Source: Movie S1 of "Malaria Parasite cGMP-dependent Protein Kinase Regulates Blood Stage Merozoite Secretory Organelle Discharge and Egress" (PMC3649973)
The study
The authors use drugs and an inhibitor-resistant mutant to ask what the Plasmodium falciparum kinase PfPKG does at the end of the blood-stage cycle. At this stage the parasite is a schizont, a multinucleated form inside a red blood cell that divides into daughter merozoites.

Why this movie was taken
It belongs to tests of the state of schizonts kept in C1, a reversible PfPKG inhibitor. Purified schizonts (apparently wild-type 3D7 clone) received C1 at about the 13–14 nuclei stage, matured in it for about 7 h, were washed, resuspended in fresh warm medium without C1 and filmed immediately. A companion movie shows the same washout with the cysteine protease inhibitor E64 added. Single panel, live differential interference contrast (DIC) in greyscale, 100× objective, 37°C, no fluorescent marker. Images were taken every 5 s for 30 min; the printed clock runs from 00:00:00 to 00:29:55 (h:min:s). Many file frames are repeats. Scale bar 10 µm.

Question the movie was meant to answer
What, if anything, happens to C1-treated schizonts after the inhibitor is removed, and over what time?

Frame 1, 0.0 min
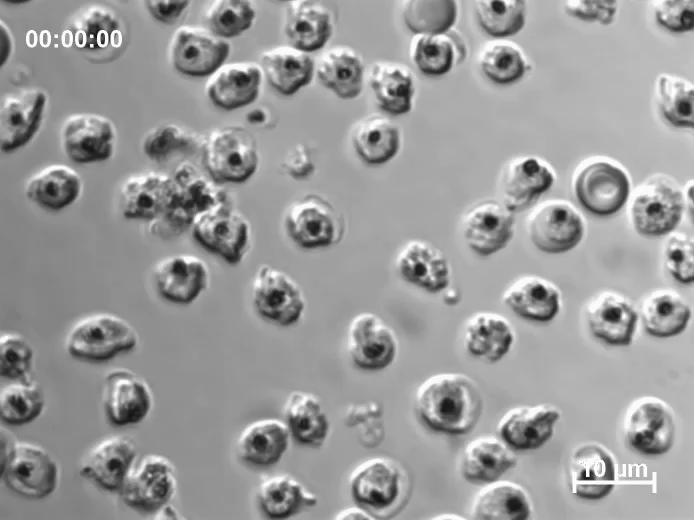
Each infected red cell here holds a schizont, whose daughter merozoites lie inside a parasitophorous vacuole that is itself enclosed by the red cell membrane. The compact dark body in most cells is haemozoin, crystallised haem left from haemoglobin digestion and now gathered in the residual digestive vacuole.

To spread, merozoites must break the vacuole membrane and then the host membrane. Other work places PfPKG upstream of this: cGMP activates it, calcium rises, and the protease SUB1 is discharged into the vacuole, where it processes proteins needed for rupture. C1 blocks the kinase, so the washout asks whether the held schizonts are still viable and ready to egress, and how quickly. Fast, clustered rupture would suggest they had matured up to a late block; a long delay would suggest development still had to be completed.

At time zero most schizonts are still closed. Many have lumpy, lobed contents around the pigment, consistent with formed or forming merozoites, though DIC cannot show whether segmentation is complete. Smoother cells suggest mixed maturity, and a few pigment-free cells, one a clear disc, are probably uninfected. The granular clump in the close-up may include schizonts that broke before filming or during handling, so it cannot be counted as a response to washout.

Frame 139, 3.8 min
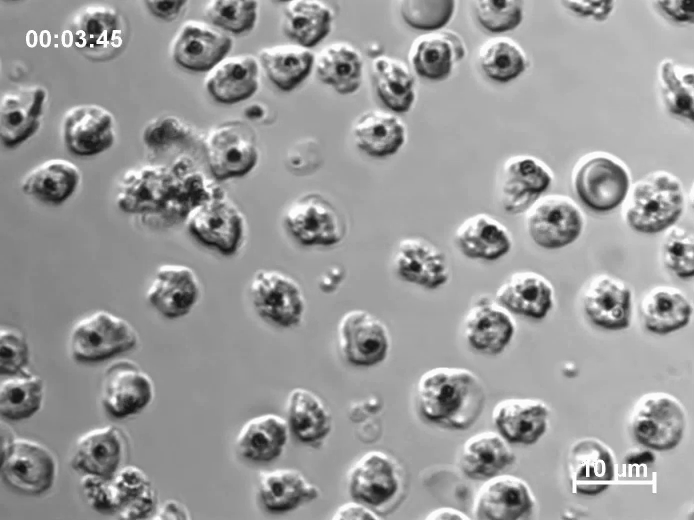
Most schizonts remain closed nearly four minutes after washout, so C1 removal has not set off immediate mass rupture. If PfPKG is recovering its activity, its downstream steps, which are probably calcium release and SUB1 discharge, would still have to play out, and DIC shows none of them directly.

The granular member of the pair at the lower left is not a convincing early egress. It already lacks a single compact pigment body at 0:00, it rolls and shows a second granular piece within the first minute, and it scatters no merozoites. It is more likely a clump of parasites damaged before filming, like the one in the close-up; the schizont beside it stays closed. The few merozoite-sized bodies elsewhere drift in without a visible parent, so they may predate filming.

Several schizonts look more lobed, and one near the scale bar becomes rounder as its pigment shifts to the edge. Swelling before egress could do this, but so could a cell rolling or refocusing, since the shapes and pigment positions of neighbours also vary.

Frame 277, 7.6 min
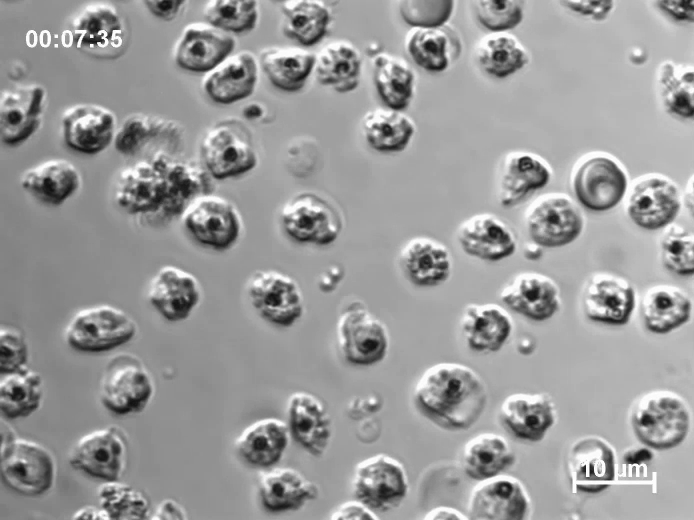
Nearly eight minutes after washout, the schizonts are still in the lag before egress: almost all remain closed, and none visibly bursts in this interval. If C1 has left the cells, PfPKG signalling or the proteolysis that follows it is probably still under way, though DIC cannot show either. Incomplete merozoite formation in some cells could also contribute to the delay.

The clearest change comes at the end. One schizont in mid-field keeps an irregular, angular outline until 7:20, then by 7:30 is a round rosette of merozoite-sized lobes around its pigment. So abrupt a change fits the rounding up of the vacuole that other work places just before membrane rupture (PMC11731718), although rolling could mimic it. The schizont touching the granular clump more gradually loses its pointed end, and in the large schizont with a clear side space the parasite mass spreads within a rounder host outline. Neither change is specific to egress.

A few single merozoite-sized bodies settle between intact cells without a visible parent, so they are not evidence of new rupture. The granular clump at the lower left shifts and regroups but still scatters no merozoites.

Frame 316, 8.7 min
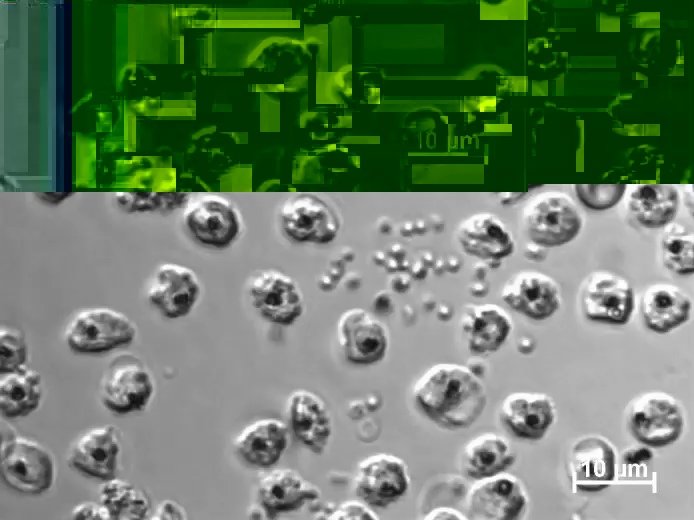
The first clear egress now happens, just under eight minutes after washout, so at least one schizont held in C1 stayed viable and could finish the programme. The mid-field rosette loosens at 7:45, and by 7:55 separate round merozoites lie scattered beyond the old cell outline. They spread further by 8:15, leaving a dark pigment-bearing body, probably the residual body with its haemozoin. That this cell burst suggests its earlier rosette shape was preparation for egress, not just rolling.

The final step takes about ten seconds, against minutes of lag. Slow, invisible signalling and proteolysis downstream of PfPKG probably came first, ending in abrupt failure of the vacuole and host membranes. In other studies the host membrane curls and everts, throwing merozoites outward; here it is not resolved.

Neighbours stay closed, so the release is not yet synchronous. The top of the current frame is corrupted, but that region showed no rupture through 8:15.

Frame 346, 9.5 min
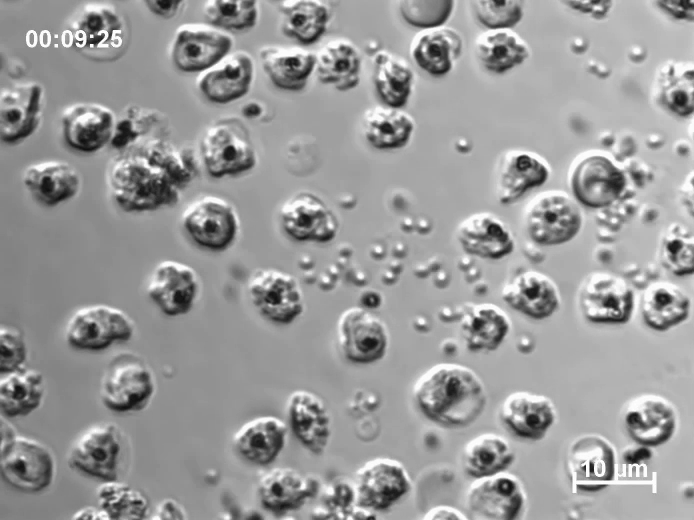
Release is gathering pace: a second schizont, beside the smooth, probably uninfected red cell, still surrounds its pigment as a closed, lobed body just before 8:45, then at 8:45 is a spray of merozoites. Rupture within a frame or two again suggests slow preparation followed by sudden membrane failure. Following the first egress by about a minute, it fits schizonts held near a shared late block, with small differences in maturity or signalling spreading their timing.

These merozoites disperse less than the first brood. Many stay bunched against the smooth cell, and from 9:10 dark material, probably the pigmented residual body, lies at its rim. Contact could be early attachment or simple crowding; no merozoite is seen entering.

The schizont cut off by the bottom edge, still closed at 9:10, has broken into grains by 9:20, a third egress. A few merozoites lay beside it from about 8:30, so another cell may have opened just out of view. Free merozoites near the upper right have no clear parent. Most schizonts remain closed, but the round one below the smooth cell now shows distinct lobes around central pigment, as the first did before rupture.

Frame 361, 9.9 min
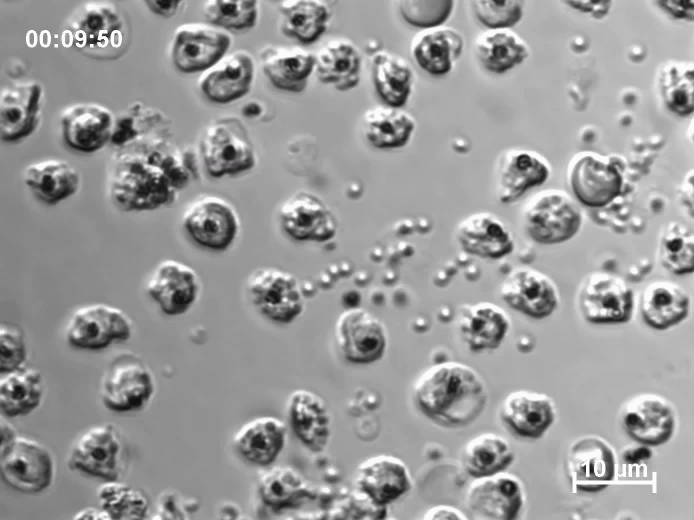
The newly released merozoites may now be engaging a host. The smooth, probably uninfected red cell, nearly round at 9:25, has by 9:50 become notched, with small merozoite-sized bodies at the dent. In other work, attached merozoites deform red cells before entering (PMC7644091), so this may be an early invasion step. Passive bending is also possible, and no entry is seen. The dark material is hard to make out against the notched rim, and part of this brood now extends outward, so its bunching was partly temporary.

The round schizont below it remains closed, but its clear rosette has blurred and its pigment is no longer crisp or central. Merozoites could be shifting inside a still-intact host membrane, perhaps after vacuole rupture, though rolling or refocusing could look the same.

Grains between the two bottom schizonts spread further, confirming egress there. The lobed cell at the bottom edge further left keeps its outline and pigment; the grains around its pointed end are free merozoites from that neighbouring brood. Most other schizonts stay closed.

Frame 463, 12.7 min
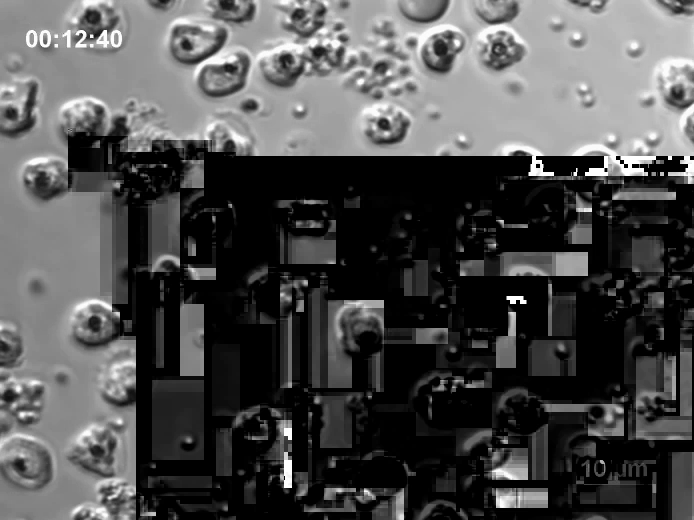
The schizont population now enters a burst of egress. The round schizont just beyond the scale bar is a spray of merozoites by 11:55, the right-hand cell of the pair at the right edge goes between 12:00 and 12:10, and by 12:40 a rosette and an elongated cell near the top and one at the left edge have opened too. Five ruptures in about a minute, some twelve minutes after washout, strengthen the case that C1 held mature schizonts near a shared late block.

Two cells show the order of membrane failure. The elongated cell turns into a round rosette by 12:20, its merozoites loosen inside a round outline by 12:30, and they are out by 12:40. In the large schizont with a clear side space, the parasites fill only part of the host at 12:20, then by 12:30 merozoites occupy the whole of it while its outline stays closed. This fits the vacuole membrane breaking first and the host membrane still holding.

The smooth red cell stays distorted to 10:25, then is round again by 10:30. Transient deformation and recovery fit a failed invasion attempt; the swelling into spikes that usually follows entry (PMC7644091) is not seen. Its curved internal contour was there at 0:00, before any brood was released, so it is the cell's own dimple. The schizont below it stays closed with crisp pigment again, which weakens the idea of vacuole rupture there.

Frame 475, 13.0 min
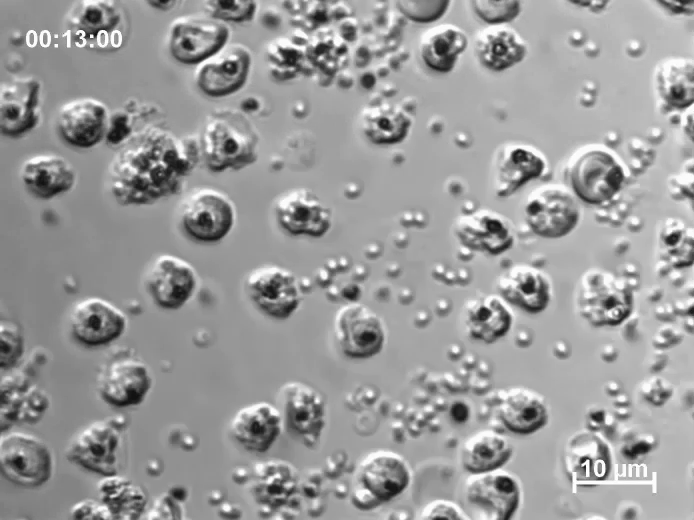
Egress keeps spreading through the population. In the cluster at the top, the two schizonts flanking the broods already released, one around a single pigment body and the other a lobed rosette, are still closed at 12:40; by 13:00 both have come apart into loose merozoites. Neighbours rupturing this close together could mean contact or released factors speed each other's egress, but a shared arrest point after C1 washout explains it as simply.

The large schizont that had a clear side space, and whose merozoites already filled its host cell at 12:30, is by 13:00 a wide spray around a dark body, its residual body with haemozoin. The host membrane therefore failed within about 30 seconds of the vacuole opening into it. At the bottom edge, the lobed cell that rounded up at 12:15 is now a loose brood that stays bunched around its pigment.

The schizont below the smooth red cell is still closed but now strikingly round, with distinct lobes and pigment displaced to one side. That fits swelling before rupture, as in other studies, although rolling remains possible. The smooth cell is unchanged, with no sign of entry. Many schizonts remain intact, so the wave is incomplete.

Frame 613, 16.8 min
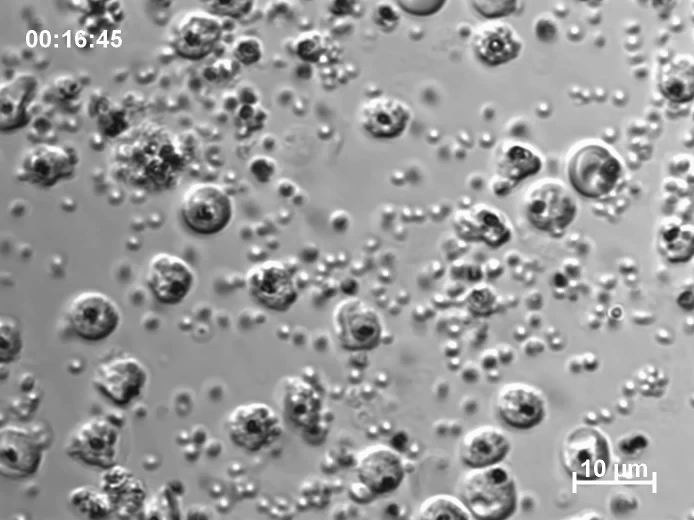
The egress wave continues instead of peaking once: between 13 and 16.8 minutes at least eight more schizonts release merozoites, so much of the C1-held population was competent to finish. At the top, the schizont touching the clear uninfected disc opens between 13:50 and 14:20, and one at the right edge by 14:40. The mid-field rosette, still closed at 15:20, is a loose brood by 15:30. The schizont on the upper right of the granular clump rounds into a rosette by 15:10 and opens by 15:20, while one on the clump's other side opens between 16:00 and 16:20. The round cell on the clump's lower right stays closed.

In the close-up pair, the upper schizont has burst by 15:10 while its neighbour still holds together; that one loosens at 16:00 and leaves only a small pigmented remnant among merozoites by 16:45. At the upper left, one of two touching schizonts has broken up by 14:50, while its partner is still closed. This weakens contact as a trigger and fits each cell reaching membrane failure on its own schedule after PfPKG is released.

The schizont below the smooth cell remains closed, so a round, lobed form does not predict imminent rupture. The remaining intact cells may be less mature or slower to respond. Free merozoites accumulate, but no entry is resolved.

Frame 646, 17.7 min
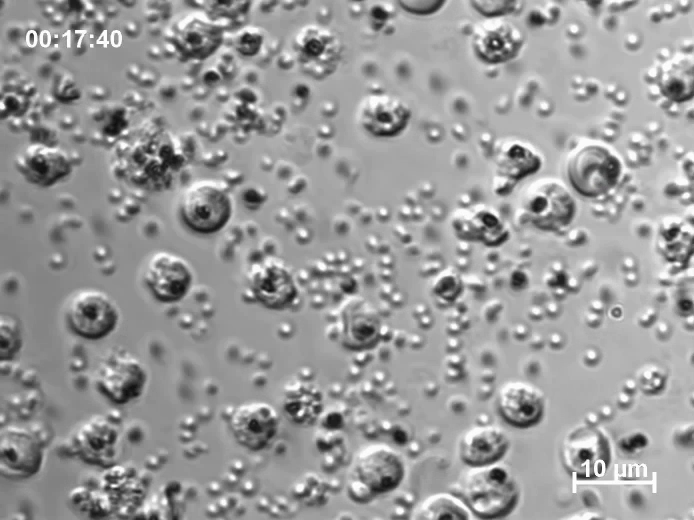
Egress continues at a slower rate, with two schizonts clearly opening in under a minute. The one at the left edge is a solid mass at 16:45 but loose grains around pigment by 17:10. In the lower mid-field, a granular elongated cell is still closed at 17:25 and by 17:40 is a rosette of separate merozoites with its own pigment at one side. The dark double body beside it is not its product: it drifts in from the bottom-edge brood released earlier and moves on past, probably as haemozoin-bearing residual bodies.

The new brood stays bunched, unlike the sprayed first brood. In the upper field, the widening rosette around pigment is also an old brood: these merozoites were released by 12:30 and have clung to the residual body for five minutes. Membrane remnants, incomplete separation or adhesion could hold them.

In the area below the smooth red cell and its neighbours, merozoites and remnants drift apart from earlier ruptures; no new burst is evident, though corruption hides this area around 17:05. The schizont below the smooth cell is still closed, as are several round cells with compact pigment. Probably these are less mature or slower after washout. The smooth cell is unchanged, with no sign of entry.

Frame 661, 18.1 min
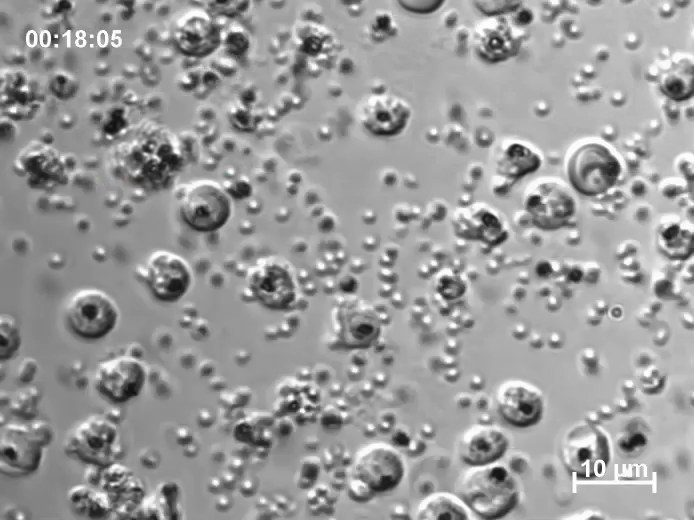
Egress continues without further acceleration: at least one more schizont, probably two, opens within 25 seconds. The round, lobed schizont in the lower mid-field, closed around its pigment at 17:40, is replaced by scattered merozoites and a small dark body, probably the haemozoin-bearing residual body; the bunched brood beside it also loosens. At the upper left, a compact parasite mass becomes a coarse cluster of grains that stays bunched. Eighteen minutes after washout, some C1-held schizonts are thus still completing membrane rupture, probably reflecting differences in maturity or in the proteolysis downstream of PfPKG.

The schizont below the smooth red cell stays closed, but its contents become lumpier and its once-crisp pigment is less distinct. Merozoites might be shifting inside, but this cell has changed appearance before without bursting.

Two host-cell outlines, one at the lower left edge and one in mid-field with merozoites against it, become angular. Attached merozoites may be deforming them, although membrane collapse is also possible, and no entry is resolved.

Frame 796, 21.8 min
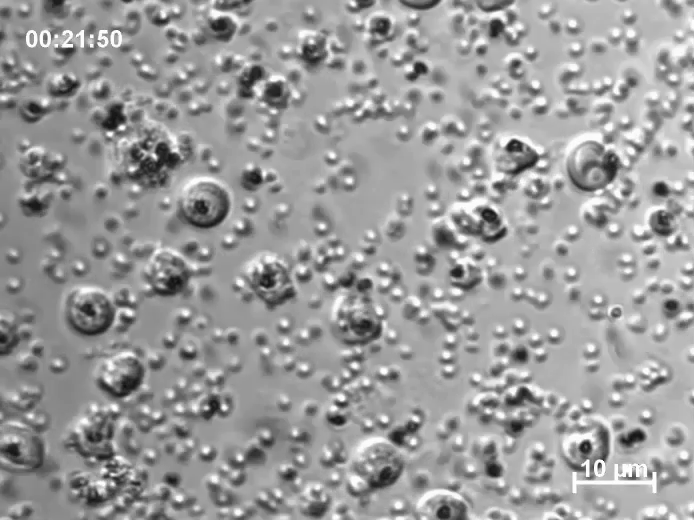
Egress keeps recruiting slower schizonts, with at least eight more opening in under four minutes, so most of the C1-held cells in view have now finished. The schizont below the smooth red cell, still closed at 20:15 with its pigment to one side, is a dispersed brood by 20:40. Its long delay was therefore slow progress rather than failure, and rupture was again fast compared with the wait.

Three neighbouring schizonts near the bottom open separately, by 18:40, 20:15 and 21:35. This further weakens contact as a trigger and favours each cell's own timetable of maturity or proteolysis. A rosette near the top edge opens by 18:45, the upper mid-field rosette by 19:15 and the remaining one of the upper-left pair by 20:55, six minutes after its partner.

The two host cells that had turned angular are rounder again, which argues against membrane collapse and fits transient deformation, possibly by merozoites. The smooth cell keeps its original dimple and the dark body at its rim, with no entry. Several remaining closed cells have smooth contents around compact pigment, so they are probably less mature.

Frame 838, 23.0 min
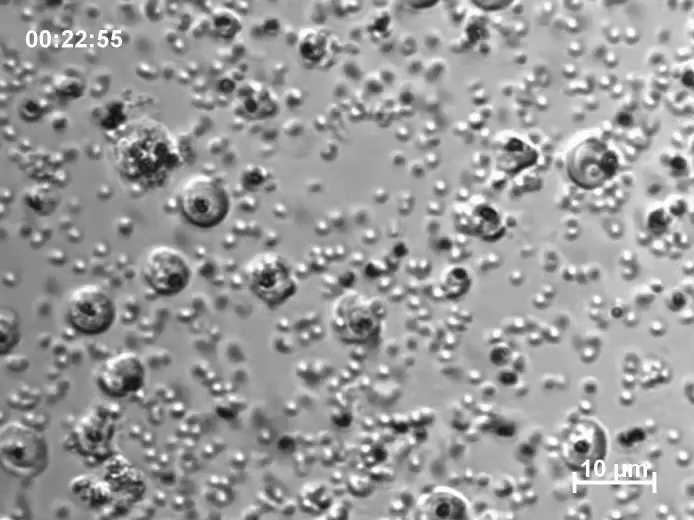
Egress is tapering as the pool of ready schizonts runs down: only one clear rupture occurs in about 65 seconds. The large round schizont near the bottom centre, still closed at 22:15 with many small lobes and pigment to one side, is replaced by 22:45 with loose merozoites and a dark body, probably its haemozoin-bearing residual body. Its lobed contents fit a fully segmented cell that reached membrane failure late, perhaps because the steps downstream of PfPKG ran slowly.

The closed mid-field cell with merozoites against it changes more ambiguously. Large lobes surround its pigment at 22:00, then its rim becomes irregular by 22:55, yet no brood is released. Merozoites pressing on the host membrane, internal rearrangement or rolling could each explain this.

Several smoother cells with compact pigment barely change, consistent with lower maturity, though damage or incomplete recovery from C1 is possible. The smooth red cell keeps its internal contour and dark rim body, so entry remains unproven.

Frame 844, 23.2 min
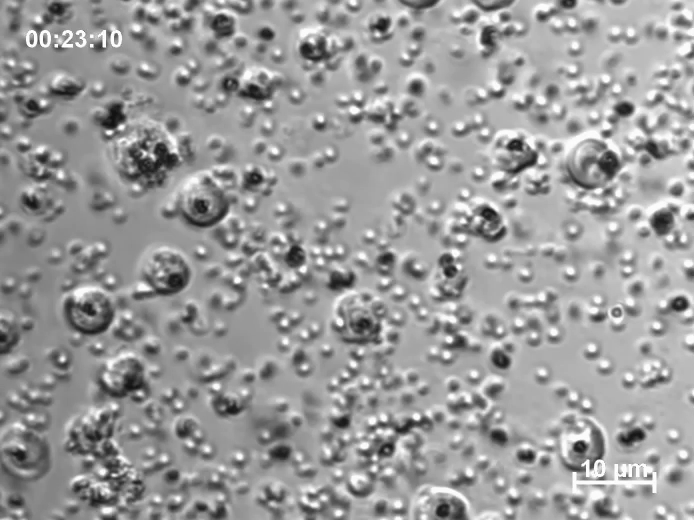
At least one more slow schizont completes egress, so some C1-held parasites still become competent to rupture 23 minutes after washout. The angular schizont just left of the mid-field cell with merozoites against it still encloses lobed contents around its pigment at 22:55. At 23:00 the contents blur and lose their distinct pigment within a faint angular outline; by 23:10 merozoites lie scattered around a dark body, probably the haemozoin-bearing residual body. The intermediate view may catch merozoites rearranging after the vacuole opens and before the host membrane fails, although defocus could contribute. Corruption at 23:05 hides the burst itself, but release still takes no more than about 15 seconds.

The small pigmented body to the right of the mid-field cell turns and changes outline. It is the remnant left when the lower cell of the close-up pair burst at about 16 minutes, so it is a residual body with retained material and not another schizont.

The mid-field cell stays closed, as do smoother cells with compact pigment. The schizont above the left-hand round cell gains a short projection at its rim, probably an attached merozoite or a membrane protrusion, without opening. The smooth red cell shows no sign of entry.

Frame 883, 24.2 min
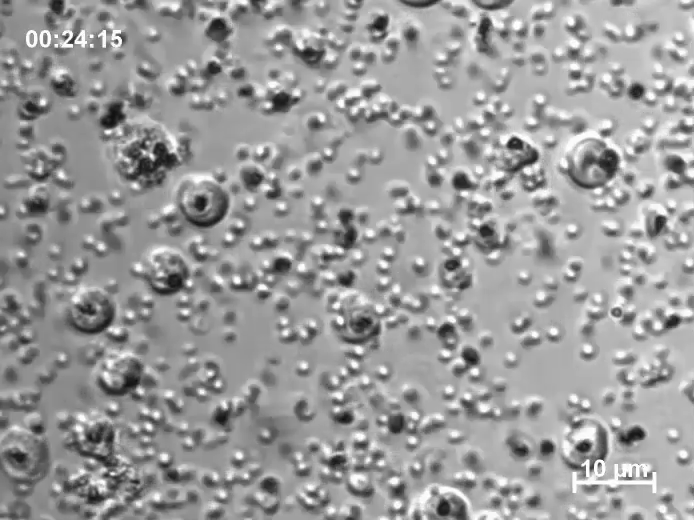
Egress continues at a trickle: one more schizont ruptures in these 65 seconds. The lumpy cell to the left of where the schizont below the smooth red cell used to lie had been closed since the start. It keeps its outline at 23:10, its contents break into many small lobes around the pigment by 23:20, merozoites lie outside a shrunken pigmented core by 23:30, and only a dark residual body with a few grains remains by 24:15. The loosening of its contents before release fits vacuole rupture followed by failure of the host membrane, late but in the usual order.

No other closed schizont opens. The smoother cells with compact pigment on the left, near the scale bar and at the bottom edge stay intact. They are probably less mature or damaged, though very slow recovery remains possible.

The mid-field cell stays closed, and merozoite-sized bodies at its rim shift without clear entry. The projection on the left-hand schizont is gone by 24:15 without rupture, so a transient contact is more likely than a lasting membrane protrusion. Free merozoites and pigmented bodies keep drifting apart, while the smooth red cell is unchanged.

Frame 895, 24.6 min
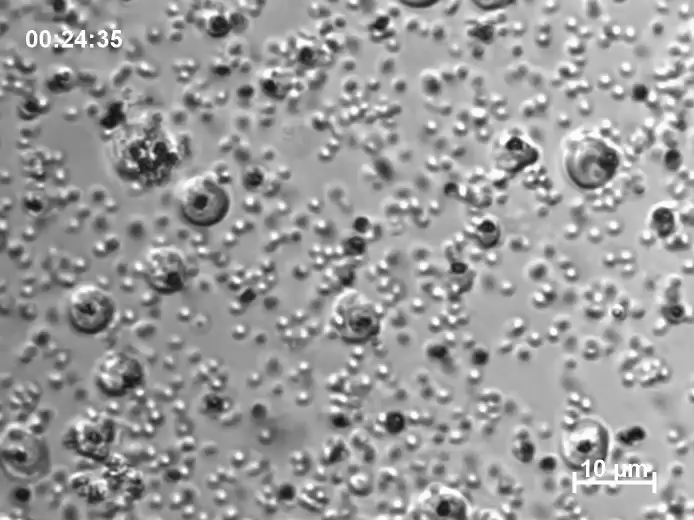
Egress pauses: every schizont that was closed at 24:15 is still closed at 24:35, including the mid-field cell and the smoother cells with compact pigment. Twenty seconds is too short to say that the remaining cells have failed. Still, the lack of swelling or loosening fits the idea that few parasites now lie close to membrane rupture, whether from immaturity, damage or slow recovery of signalling after C1. Corruption hides most of the field between the two ends, but no new brood has appeared where a closed cell stood.

The free merozoites, by contrast, have redistributed widely while the larger cells hold their places. These small bodies are probably carried by Brownian motion and fluid flow, with the larger cells settled or stuck to the glass. Several pigmented remnants turn or lose neighbouring grains, consistent with residual bodies shedding loosely attached merozoites. Merozoites still lie around the smooth red cell, whose dimple and dark rim body persist, with no sign of entry.

